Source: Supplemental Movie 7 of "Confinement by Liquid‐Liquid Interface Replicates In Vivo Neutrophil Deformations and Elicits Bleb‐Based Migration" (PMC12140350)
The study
The authors make collagen-coated channels, lower than a cell is wide, in which culture medium is covered by silicone oil. The oil-medium boundary is a soft, deformable barrier. Cells enter from one droplet and migrate towards chemoattractant (fMLP) in another. 'Pioneer' cells are the first into the channel and meet the interface at their front; 'trailing' cells follow behind them.

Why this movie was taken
To look at actin and protrusions at the front of cells near the interface. The cells are human PLB-985 cells differentiated into neutrophil-like cells with DMSO, stably expressing LifeAct-mRuby (F-actin), in a 30 µm wide channel. No inhibitor is mentioned. It is a single panel of spinning-disk confocal fluorescence in false colour (brighter presumably means more LifeAct signal). The caption describes a pioneer cell (top) and a trailing cell (bottom). A vertical white line is labelled 'interface'. Frames are 1 s apart; the printed clock runs from 0 to 400 s. Scale bar 20 µm.

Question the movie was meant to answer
What kind of protrusions does each cell make, and do their shape and actin signal depend on the cell's position relative to the interface?

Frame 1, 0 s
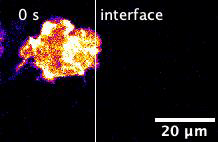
A neutrophil-like cell is confined in a channel lower than its own diameter, with its presumed front against the oil-medium boundary. Neutrophils following fMLP normally polarise: receptor signalling through Rac drives branched, Arp2/3-dependent actin assembly that pushes the front membrane forward, while RhoA and myosin II contract the rear. In confined cells, pressure can also push out blebs, which start with little actin. Here the front must push against a soft interface held by interfacial tension, so the experiment asks whether that contact alters protrusion type and F-actin, with a trailing cell for comparison.

The cell, probably the pioneer, is spread to roughly 27 by 22 µm, as expected of a squeezed cell, and its rounded front reaches about 2 µm past the marked interface, so it may already be indenting the boundary. LifeAct is strongest in a broad zone behind that front and in patches at the side lobes, suggesting actin-rich protrusions or cortex there rather than one dominant leading edge. A thin process at the opposite end resembles a retraction fibre, consistent with a rear there. Only a faint signal lies behind it, possibly another cell, and no trailing cell is yet clearly in view. One frame cannot show which lobes are growing, and the brightest patches appear saturated.

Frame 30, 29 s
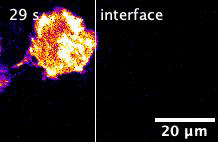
The cell is reshaping rather than advancing: it contracts its rear and spreads sideways while its front yields at the interface. The rear lobe is drawn smoothly into the body over about 25 s, moving the rear some 3 µm forward, consistent with myosin II contraction and weakening adhesion. A LifeAct-positive process stays behind and lengthens as the body leaves it, which supports the retraction-fibre reading.

The leading edge holds about 2 µm past the marked interface until about 21 s, then slips to less than 1 µm past it by 29 s. The body becomes shorter and wider while its confined area falls by only about 3%. The side lobe away from the retraction fibre extends about 3 µm, and its LifeAct-rich patch nearest the front lengthens along the margin, suggesting local actin assembly. Probably the soft boundary resists forward growth and protrusion shifts to the flank, though ordinary competition between lobes could do the same. The line is fixed, so boundary recoil is not measured. A second, dimmer cell edge now enters behind, probably the trailing cell.

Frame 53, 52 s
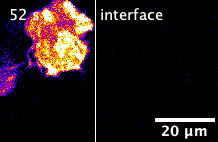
The pioneer is switching leading edges: the lobe that met the interface withdraws while its flank lobe takes over the forward push. From about 33 s a cleft deepens between them. The old front falls back roughly 2-3 µm, and the flank lobe's LifeAct-rich tip advances about 3 µm, nearly to the marked line, while also spreading sideways. Its sustained actin signal suggests Arp2/3-driven protrusion, perhaps probing another stretch of the boundary. The old front's withdrawal could reflect interface resistance or lost competition between lobes.

A rounded lobe also bulges about 3-4 µm rearward on the same flank. Its dim rim moves beyond a LifeAct-rich arc that then breaks down, as when membrane separates from old cortex in a bleb, although growth over 10-15 s is slow for one and a thin lamella remains possible.

The retraction fibre recoils into a small loop by 37 s, suggesting its far attachment released. The dimmer, probably trailing cell advances about 2 µm behind a broad, streaked front, with a faint process reaching toward the pioneer's rear.

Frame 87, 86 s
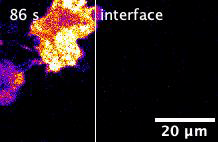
The pioneer commits to its flank lobe, which meets the marked interface by about 58-63 s and then stalls there until about 75 s, its tip packed with LifeAct. This suggests that actin assembly is pushing against a resisting boundary. From about 78 s a rounded, low-LifeAct bulge emerges beside that tip rather than from it, extending roughly 2-3 µm past the line by 86 s, while the dense tip signal thins. That could be a bleb or thin lamella indenting the interface, and its low actin argues against a dense pushing network. Part of the lobe lies outside the recorded field, so its full width is unknown.

The old front retreats another 2 µm and narrows while its LifeAct signal intensifies, probably as contraction compacts and thickens it. The rear bulge regains a LifeAct-rich margin, then draws in after about 75 s; cortex rebuilding favours a bleb but does not prove one. New thin strands trail behind, probably retraction fibres.

The trailing cell advances about 2.5 µm, and its streaked front becomes smooth and rounded, with a compact LifeAct patch at the tip by 80 s.

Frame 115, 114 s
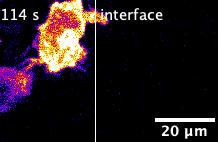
The pioneer pushes a narrow protrusion past the marked interface while drawing in the broad flank lobe behind it. The dim bulge seen at 86 s swells into a rounded knob about 4-4.5 µm past the line by 100 s, then stalls. LifeAct fills it while it is still growing, as when a pressure-driven bleb rebuilds its cortex, although a growth phase of about 20 s is slow for a bleb and a thin actin-driven process could look similar. The further rise by 114 s comes as the knob narrows into a finger, so concentration of existing F-actin could explain that part. Mainly after 95 s, the lobe recedes about 3-4 µm, leaving the knob on a LifeAct-positive stalk. Probably the soft boundary yields to a small bulge, but whether it deforms is not visible.

The pioneer's rear flank also retracts about 3 µm, and F-actin beside the cleft becomes denser, consistent with contraction. The strand from its rear brightens and now meets the trailing cell, so it is probably the pioneer's tether rather than that cell's process.

The trailing cell advances about 2.5 µm, its front broadening and a dim margin spreading beyond its LifeAct patch.

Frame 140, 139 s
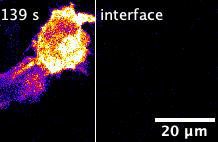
The pioneer withdraws its finger from the interface and opens a new protrusion in the neighbouring cleft. The finger holds about 4 µm past the line until about 122 s, then shortens to nearly level with it by 139 s, becoming stubbier and denser in LifeAct. This fits a bleb whose rebuilt cortex is contracting, perhaps helped by interface resistance, although retraction of an actin-driven finger could look alike. The flank lobe behind it also draws in by about 2-3 µm.

Between 135 and 139 s, the cleft fills with a rounded bulge that advances about 3 µm. Its speed and lower LifeAct than the adjoining body make it the strongest bleb candidate so far. It still stops about 2 µm short of the line, so contact with the boundary is not evident as its trigger.

The trailing cell speeds up, advancing about 5 µm behind a broad, dim front until it abuts the pioneer's rear. The brightened tether now lies along its flank, where the two cells' signals cannot be cleanly separated.

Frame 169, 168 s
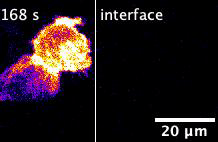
The pioneer gives up its finger at the interface and rounds up, while small blebs move its active front into the former cleft and toward the trailing cell. The finger withdraws steadily to about 4 µm short of the marked line, and its flank collapses inward by a similar distance into a dense LifeAct cap, probably through actomyosin contraction.

The cleft bulge gains a bright LifeAct rim within about 5 s and fills soon after, strengthening the bleb reading because cortex reassembly follows low-actin expansion. A second bulge, initially dimmer, appears beside it by 149 s, fills by about 158 s and stalls roughly 1 µm short of the line. The scalloped margin then smooths by 168 s. Contraction of the old flank may supply the pressure, but this is not measured.

The trailing cell advances about 4-5 µm, mostly before 154 s, sliding its broad front alongside the pioneer. LifeAct then concentrates toward its leading margin, suggesting actin-driven extension rather than discrete blebs, though light from the bright pioneer may contribute where they touch.

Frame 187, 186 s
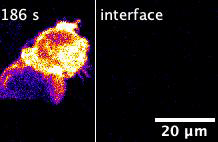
The pioneer stops pushing at the interface and is now protruding backward, toward the trailing cell. Its interface-facing margin slips back slightly, to about 2 µm short of the line, leaving thin spikes near its corner that are probably retraction fibres, though filopodia could look alike. A rear lobe extends about 3-4 µm, mostly between 174 and 183 s, and is LifeAct-rich throughout. This favours actin-driven extension or movement of existing cortex over a fresh bleb, although a dim rim beside it from 177 s may be a small bleb. A small knob in the notch between the cells also appears by 177 s, then brightens and merges with the body, as a bleb rebuilding its cortex would.

The old flank's dense cap draws in about 1 µm more, consistent with slow contraction.

The trailing cell, still far from the line, extends a LifeAct-rich tongue about 2 µm forward and 3-4 µm sideways past the pioneer, while its body dims. Its steady growth with actin at the edge fits actin-driven protrusion, probably steered around the pioneer.

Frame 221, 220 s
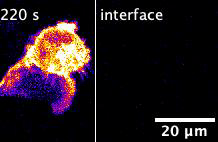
The trailing cell now makes the sustained advance, while the pioneer, rounded up, only briefly probes toward the interface. The trailing cell's tongue moves steadily about 3 µm forward and a similar distance sideways, broadening into a crescent that curves around the pioneer. From about 203-209 s LifeAct sharpens into a continuous band along its convex leading margin, about five times brighter than the cell body behind. Smooth growth with F-actin at the edge strengthens the case for a lamellipodium-like, probably Arp2/3-driven front rather than blebs. It remains about 7 µm short of the line, so this shape arises without evident interface contact.

The pioneer pushes out a small knob at about 198-202 s, to about 1 µm from the line. It emerges rounded and low in LifeAct within a few seconds, then fills by about 207-209 s, as a bleb rebuilding its cortex would. By 216-220 s the margin beside it has moved out and the knob merges into a rounded edge. The pioneer's rear lobe withdraws about 1.5 µm, mainly after 197 s, and tapers, suggesting contraction has ended the backward protrusion.

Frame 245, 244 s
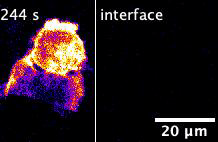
The trailing cell keeps advancing with a steady, actin-rich front while the pioneer contracts, so their leading margins are now nearly level. The trailing front gains about 3 µm at an even pace, to about 4 µm short of the marked line. Its sideways tip stops spreading and swings forward, straightening the crescent into a broader LifeAct band with a dim body behind. Continuous F-actin without successive low-actin bulges further supports a lamellipodium-like front. Its far margin is also drawn in, with a sharpening LifeAct edge, suggesting rear retraction, though the pioneer's tether may contribute to that signal.

The pioneer's front withdraws about 1.5 µm and smooths, and its rear flank draws in about 3 µm. The dense cap on its outer flank extends rearward, and a LifeAct-rich knob rises about 2 µm beside it from around 232 s. Cortical contraction could be bunching F-actin there; the high actin makes a fresh bleb less likely, but a small actin-driven protrusion is possible. Small gaps between the cells suggest their contact is only partial.

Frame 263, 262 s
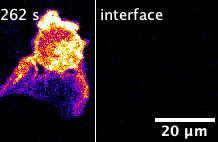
The trailing cell overtakes the pioneer, which rounds up and protrudes sideways, away from both its neighbour and the interface. The trailing front gains about 2 µm, to roughly 2 µm short of the marked line, and its LifeAct band thins into a sharper edge. This still fits a lamellipodium-like front that has not evidently met the boundary.

The pioneer's lateral knob grows steadily by about 3 µm and widens rearward. It stays LifeAct-dense, favouring actin-driven growth or displacement of existing cortex over a fresh bleb, though saturation could hide a dim phase. From about 256 s the cap's base dims under the knob, perhaps as cytoplasm enters it. A spike of 1-2 µm persists on the interface-facing side from about 250 s, probably a filopodium or retraction fibre.

The gap between the cells widens and a thin LifeAct-positive strand bridges it, suggesting loosening contact. The trailing cell's far margin now stretches rearward, mainly after 256 s, which weakens the earlier rear-retraction reading; tether tension could contribute.

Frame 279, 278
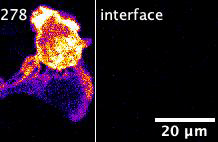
The trailing cell is closing on the interface while the pioneer draws in its tail and extends sideways. The trailing front gains about 1 µm, to roughly 1 µm short of the marked line, with its LifeAct-rich edge continuous. Its sideways end spreads about 2 µm and rounds, so the lamellipodium-like front is still widening without evident boundary contact.

The pioneer's lateral knob grows another 2 µm or so and leans rearward. Lower-LifeAct cell body pushes into its base, which supports cytoplasm flowing in behind a dense actin cap. A dim rim on the cap's interface-facing side, clearest by 278 s, could be a new bleb.

The spike on the pioneer's interface side thickens at its base and lengthens, its dim tip reaching about 1 µm from the line. The tip's forward movement favours a small active protrusion over a retraction fibre, although the body behind also recedes slightly.

The pioneer's tether shortens into a rounded lobe trailing thin strands, consistent with tail contraction and partial detachment.

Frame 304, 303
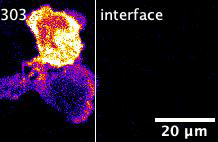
The trailing cell reaches the interface region and its advance stops: the dim outer margin of its front grazes the marked line by about 286-294 s and then holds there for 10 s or more. Its LifeAct band weakens meanwhile, losing about a third of its peak signal by 305 s in the stretch nearest the pioneer, while the part farther along stays bright. The sideways end swings forward by 1-2 µm, flattening the front parallel to the line. Boundary resistance probably contributes, but contact is not shown directly, and the front remains a continuous sheet without clear blebs. Behind a narrow neck, a broad dim lobe enters from about 284 s, either this cell's rear or another cell.

The pioneer retracts its interface-facing spike to a stub, showing that the probe was transient. The dim rim beside its cap swells about 3 µm toward the interface. Dense F-actin stays behind it, suggesting membrane leaving old cortex in a bleb, although slow growth allows a thin lamella. Cytoplasm probably fills the lateral knob as the cap thins into an arc. The pioneer's tail lobe draws in, leaving strands, while its margin facing the trailing cell becomes LifeAct-dense, consistent with contraction.

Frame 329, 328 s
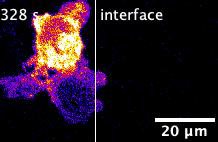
The trailing cell changes its protrusion type on reaching the interface: its lamellipodium-like edge dissolves and two rounded blebs push past the marked line. The first erupts at about 307 s and reaches roughly 3.3 µm by 310 s, about 0.7 µm/s compared with 0.1 µm/s for the earlier sheet, then slows near 3.5 µm. A second appears farther along the front from about 318 s and reaches about 2.5 µm. Both start with little LifeAct. The old front band fades to about a third away from the first bleb by 320 s, with the loss beginning before the second bleb appears, and a weaker strip stays behind the first bleb. In Dictyostelium, too, blebs expand abruptly and leave fading cortex behind, whereas pseudopods advance steadily with F-actin at the edge [PMC7007555]. Pressure has therefore probably pushed membrane out where cortex weakened; the first bleb's brighter tip at 328 s may be cortex rebuilding. The timing favours an interface effect, though force and boundary deformation are not measured. A LifeAct-rich streak along the cell's rear margin could be contractile cortex or the pioneer's tether.

The pioneer's dim rim grows into a lobe, extending at least 4 µm mainly sideways to the edge of the recorded field, then gains LifeAct. Its lateral knob withdraws about 3 µm meanwhile, so contraction there may drive cytoplasm into the lobe. This supports the bleb reading, though growth is slower than in the trailing cell.

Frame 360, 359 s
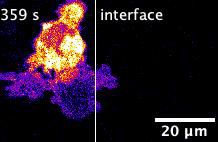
The trailing cell now advances past the marked interface by repeated blebbing: one bleb rebuilds its cortex, then a second grows from it. From 328 to 345 s the first bleb holds near 4 µm while LifeAct builds into a curved rim at its tip, more than doubling its brightest signal. At 345-346 s a dim bulge jumps about 2 µm beyond that rim within a second or two and reaches about 7 µm by 350 s. The rim stays behind as a fading patch, as expected when pressure pushes membrane off old cortex. Growth then stops near 7 µm, and a dim side lobe emerges by about 356-359 s. The other bleb shrinks by about 1 µm, perhaps because pressure is relieved through its neighbour. Boundary deformation is still inferred.

The pioneer's sideways lobe, partly outside the recorded field, fills with LifeAct and rounds up on a neck as the adjoining corner of its body draws in about 3 µm, consistent with cortical contraction. From about 338-344 s, LifeAct-rich bulges also extend about 3 µm rearward and toward the trailing cell; cortex displacement or actin assembly could drive these.

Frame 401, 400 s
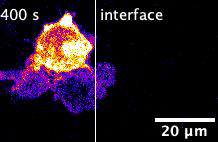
The trailing cell stops gaining ground past the marked interface and broadens its blebbing front instead. Its tip holds about 6.5-7 µm beyond the line, as it has since about 350 s, while new rounded bulges fill in beside the first protrusion from about 362 s; the small separate bleb farther along shrinks away. These low-LifeAct lobes still favour pressure-driven protrusion, and resistance from the boundary probably helps stall them, though its deformation is not visible. The cell's outer flank draws in about 2 µm and its rear lobe (if it belongs to this cell) rounds and moves forward, consistent with contraction sustaining pressure.

The pioneer retracts its sideways lobe about 4 µm, mainly after 373 s, into a dense LifeAct cap, and withdraws its bulge over the trailing cell by about 380 s, leaving strands that may be residual attachments. Meanwhile its interface-facing margin sharpens into a LifeAct-rich point, advancing 2-3 µm to within 1 µm of the line by about 380 s, then slowing. A dim bulge emerges beside this point from about 388-392 s, probably a fresh bleb. The pioneer therefore renews its push toward the interface, perhaps using cytoplasm displaced from the retracting lobes.

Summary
Neutrophil-like cells squeezed in a channel can advance by assembling actin at the front, or by contracting so that pressure pushes membrane out as blebs. The pioneer starts with its front at the marked interface, then moves its activity among several lobes. A low-LifeAct knob emerges past the line from about 78 s, gains actin, narrows to a finger by 114 s and withdraws from about 122 s. Further bulges fill the neighbouring cleft at 135-158 s, and the first gains actin about 5 s after it expands. The pioneer then rounds up, protruding rearward and sideways, with another brief bleb-like knob at 198-209 s, and pushes firmly toward the line again only from about 380 s.

The trailing cell advances alongside it at about 0.1 µm/s. By about 203 s it carries a continuous LifeAct band along a smooth, lamellipodium-like front, which grazes the line by about 290 s and holds there. The band weakens, and from 307 s low-LifeAct blebs cross the line in sudden steps of 2-3 µm. One bleb grows from another at 345-350 s, and the front then stays about 7 µm beyond the line while it widens. Contraction probably powers these blebs, but pressure was not measured.

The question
Largely yes for the trailing cell. Away from the line its front is a smooth sheet with LifeAct at the edge about 4-6 times the cell body (186-300 s). At and beyond the line it forms rounded blebs, and the front signal falls to about 1.5-2.5 times the body (312-400 s). The drop takes under 20 s while the body signal hardly changes, so bleaching does not explain it. A similar switch occurs in Dictyostelium, where compressive load brings a shift from pseudopods to blebs in under 10 s [PMC7007555], and confined human neutrophil-like cells can migrate by blebs when branched-actin assembly is disrupted [PMC6805013]. The companion movie of another pioneer also shows rounded, low-LifeAct front lobes.

The pioneer makes bleb-like knobs that later gain actin (78-144 and 198-209 s), along with LifeAct-rich lobes and transient spikes. Protrusion type therefore appears to depend on position relative to the interface. The link is not strict, because the pioneer also makes bleb-like bulges short of the line and on its side (139, 200, 328 s). The trailing cell's first bleb also forms near the pioneer, so crowding could contribute. With two cells, a fixed line and no visible boundary, contact and cause remain inferred.

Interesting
1. The trailing cell overtakes the pioneer (244-349 s). The pioneer's withdrawal may open space, or a persistent sheet-like front may outcompete shifting lobes. The exchange is clear, its cause is not. Counting exchanges across many pairs, with the boundary labelled, would test this.

2. The pioneer's lobes often trade off: its lateral knob withdraws as another lobe fills (328 s), and its front sharpens as the side lobe retracts (373-400 s). Contraction may drive cytoplasm between them. I am moderately sure of the timing and unsure of the mechanism. Volume imaging with a cytoplasmic dye, plus local myosin inhibition, would test it.

3. LifeAct fades locally along the trailing front before each of its first two blebs appears (290-305 s, then 308-317 s). Cortex weakening may set where blebs form, or the front may simply thin as it presses on the boundary. I am fairly sure of the order and unsure of the cause. A membrane marker with a myosin II reporter would separate cortex loss from thinning and show whether contraction rises first.

